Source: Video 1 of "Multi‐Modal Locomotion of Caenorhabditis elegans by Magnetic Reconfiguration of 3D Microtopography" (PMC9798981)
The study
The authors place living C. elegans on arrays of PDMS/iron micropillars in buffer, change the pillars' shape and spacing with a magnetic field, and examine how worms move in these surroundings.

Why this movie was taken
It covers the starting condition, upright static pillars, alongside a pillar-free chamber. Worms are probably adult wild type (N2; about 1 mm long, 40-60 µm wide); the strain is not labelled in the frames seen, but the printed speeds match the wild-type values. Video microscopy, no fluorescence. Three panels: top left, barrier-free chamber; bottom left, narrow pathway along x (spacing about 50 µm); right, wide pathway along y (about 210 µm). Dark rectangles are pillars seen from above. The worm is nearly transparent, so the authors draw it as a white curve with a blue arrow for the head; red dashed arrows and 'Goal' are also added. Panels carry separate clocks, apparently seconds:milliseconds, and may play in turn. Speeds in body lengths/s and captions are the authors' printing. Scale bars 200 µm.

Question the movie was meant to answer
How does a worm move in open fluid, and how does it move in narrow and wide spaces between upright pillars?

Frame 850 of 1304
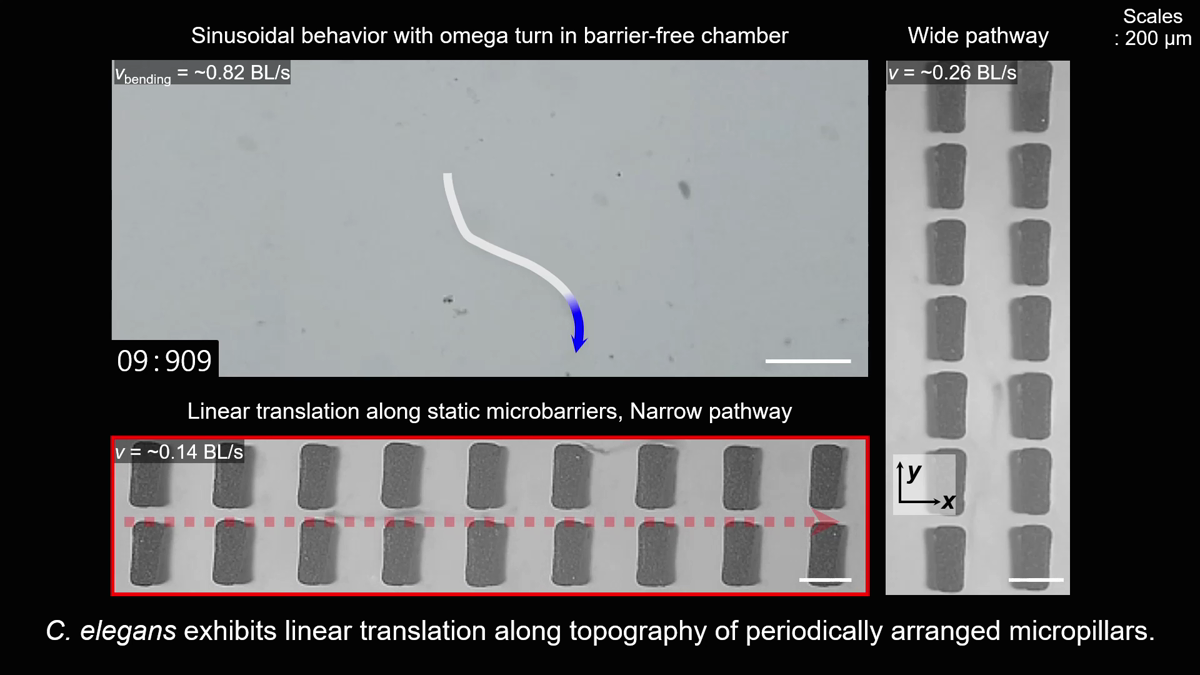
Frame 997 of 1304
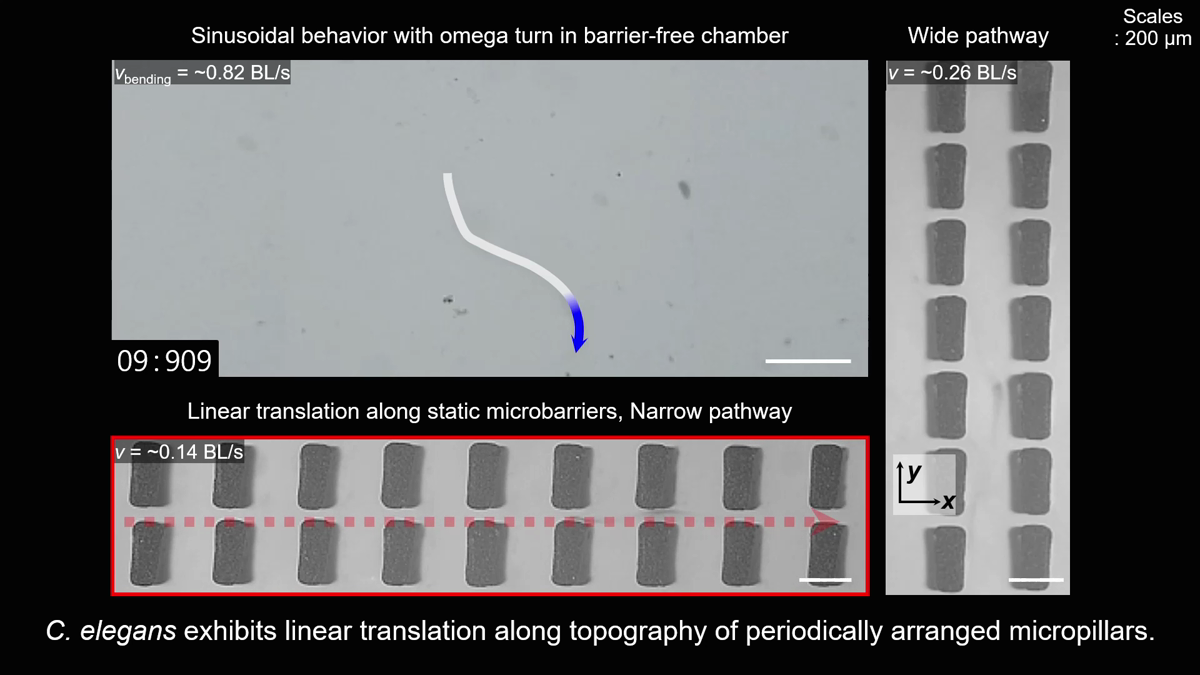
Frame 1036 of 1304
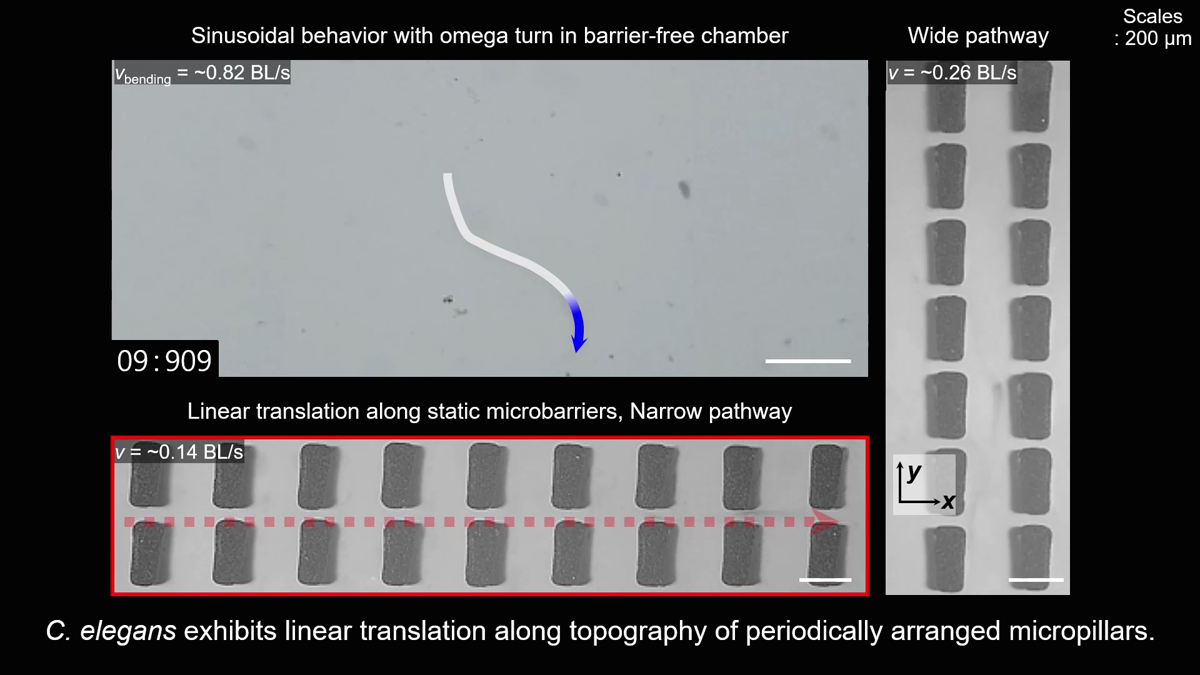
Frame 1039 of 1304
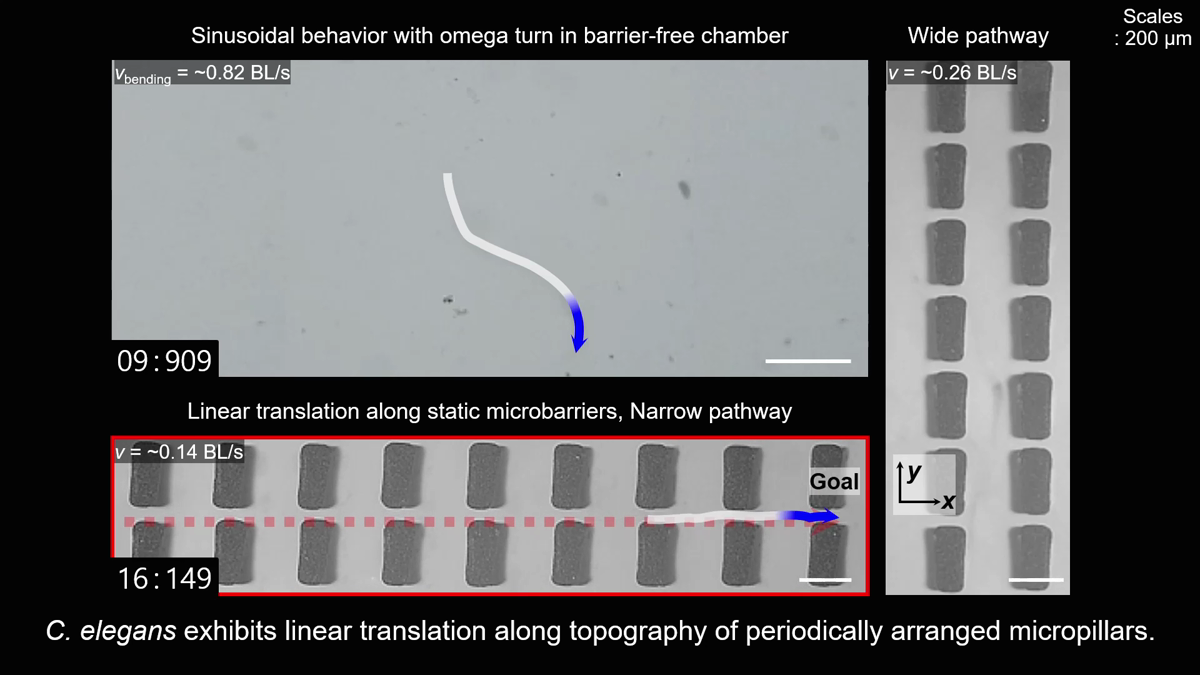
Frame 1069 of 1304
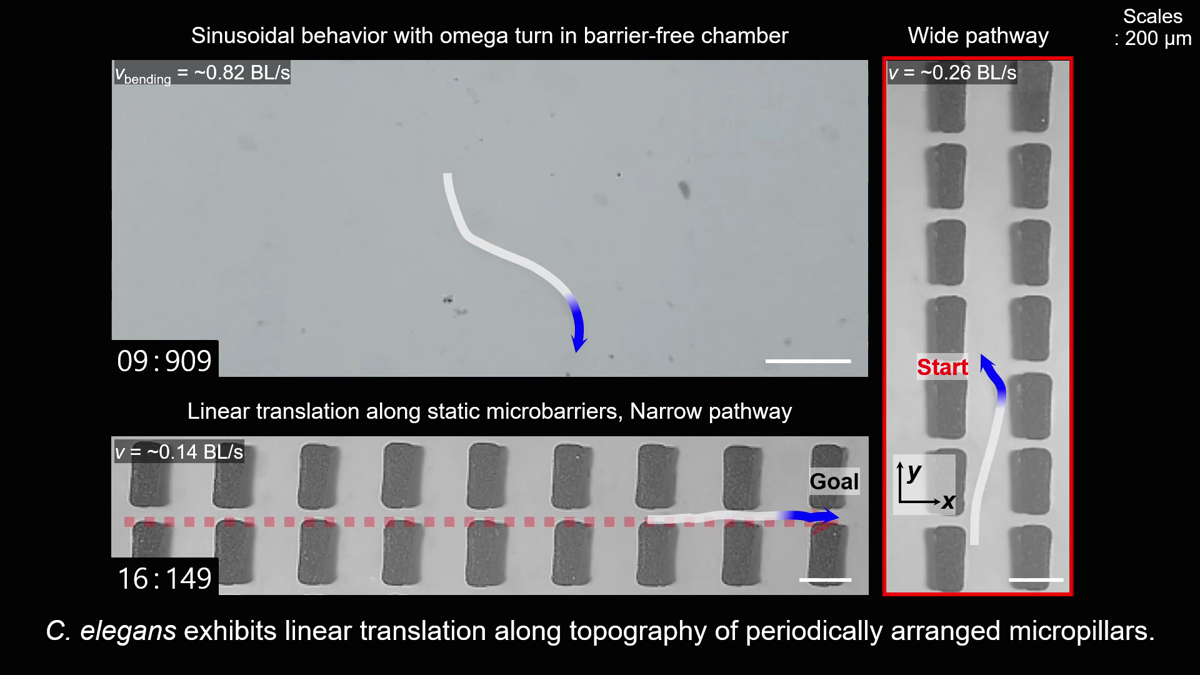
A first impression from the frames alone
The run gains too much ground per bend for so shallow a wave if fluid drag were the only source of thrust. Seen: during the run the worm bends at about 1.8 cycles/s, gains about 0.1 mm per cycle on a wave of about 0.6 mm, and swings its trunk sideways by only some tens of micrometres. It therefore keeps nearly a fifth of the wavelength. The wide-lane worm bends much deeper (about 0.12 mm side to side) and gains only slightly more, about 0.14 mm per cycle. Established: for low-amplitude undulation in viscous fluid, progress per wave rises roughly with amplitude squared, so the shallow wave should gain far less than the deep one, perhaps a few percent of a wavelength by a rough resistive estimate. Inference: pillar faces or the floor add thrust or raise sideways drag during the run, even though the bends slip. This qualifies the earlier reading that lane worms swim mainly by fluid drag. Amplitude is poorly resolved because the body is faint.

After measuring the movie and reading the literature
Pinched worm advances far despite barely visible bends
One worm threading slots about as wide as its body gained nearly as much ground per bend as one worm bending three to five times deeper in a wide lane; whether the pillars helped it or much of its bending was vertical and hidden was not tested.

The deciding tests could not be run: a drag model that includes walls, a depth measurement, and a flow tracer. The upright narrow lane is filmed once, with one worm. What follows is a confirmed measurement and an untested cause.

A worm swimming by fluid drag pays for progress with sideways bending; halving a shallow bend cuts the gain per wave about fourfold. In its run (frames 835-1036) the narrow-lane worm beats at 1.8 Hz and gains 101-120 µm per beat, on a wave of roughly 500-700 µm measured while it was slow. Its trunk moves sideways only 22-35 µm. Synthetic worms show a 60 or 120 µm wave would have been noticed, with at most about a fifth lost, where the body is visible. The one wide-lane worm bends 110-130 µm over most of its body and gains about 120 µm per beat. A simple drag estimate gives 1-2% of a wavelength for the narrow worm, against 15-20% measured.

Two facts complicate the first reader's inference. In slower phases, with similar rate and trunk amplitude, the same worm gains only 15-61 µm per beat. The visible wave alone does not set progress, and pillars may hinder as well as help. And in 4 of 4 openings the trunk fades once per beat, as a head-to-tail wave, not because of the overlay; no normal-contrast body appears to the side. Vertical bending or roll would do this, and pillars about 350 µm tall leave room. But the wide-lane worm fades as strongly, so the fading does not prove a vertical gait.

I put pillar-assisted progress at 0.50: slots of 35-50 µm hold a body 40-60 µm wide, and strongly raised sideways drag would approach the measured gain. A hidden vertical wave stands at 0.30. Flow is unlikely, as the worm slows to 28 µm/s while beating.

Three worms in the wider twisted lanes of Video S5 also gain 77-153 µm per beat on 39-67 µm trunk waves, but there gain rises with amplitude, which drag would also give.

The paper reports the straight posture, heading swing and speeds; I found no advance per beat or thrust argument, with Figs S3 and S17 seen only as captions. Worms pushing on posts are known (PMC2430527). New here is only the body-width geometry, in one animal.

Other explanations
1. Hidden vertical wave with ordinary drag, 0.30. For: once-per-cycle, head-to-tail contrast wave in 4 of 4 openings, locked in phase with lateral position along much of the body; no normal-contrast body lies to either side in dim frames; pillars about 350 µm tall leave room. About 140 µm peak to peak of total bending would suffice by the same formula (inference). Against: no depth calibration. The wide-lane worm flickers at least as strongly (10th/90th percentile 0.07-0.21; r with side 0.48-0.82), so flicker is not special to the slot and may be roll or optics. The same deep flicker persists in slow phases.

2. Larger lateral wave hidden in the dimmest frames, wrong wavelength, or a poor drag formula for a short confined body, 0.12. Against: controls recover 60-120 µm waves and undashed columns agree. For: a body too faint to detect could be anywhere; the 60 µm head swing is not in the sine estimate and could itself give thrust.

3. Bulk flow along the lane, 0.05. Against: the same worm slows to 28 µm/s while beating. No tracer was measured.

The remaining 0.03 is for other causes.

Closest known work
PMC2430527 (opened, passages): worms in agar post arrays with posts 425-475 µm apart. Bulk swimming 0.12 mm/s at 1.5 Hz (about 80 µm per cycle, my division); in posts over 1.3 mm/s at 1.92 Hz, about one wavelength per cycle, by pushing on posts. Same: swim-rate bending helped by posts. Different: deep weaving with little slip there; here a near-straight trunk in body-width slots, over 80% slip and slow phases. Left as new: only this geometry, in one worm, with the mechanism unproved. Note that 100-120 µm per cycle is not far above their bulk value, which comes from deep bends.

PMC9798981 (opened): the source.

PMC6040744 (search result only): light-field 3D worm posture, a way to test the vertical rival. PMC8758135 (search result only): confined algae, different organism. Lattice theory and roll work are known to me from memory only, untested.

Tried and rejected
Dashed overlay as cause of the contrast wave: rejected. Drift and duplicates: none. Sideways escape in dim frames: a normal-contrast body is excluded in the side strips, but a very faint one is not. First synthetic control discarded because the opening was not empty (zero motion returned 33 µm); redone in a check. Free-chamber length and contrast discarded: objects merged (95th percentile 4176 µm), so there is no barrier-free control for flicker. One wide-lane script failed, redone in a check. Not done: wall-inclusive model, depth calibration, tracer flow, run-phase and wide-lane wavelengths.

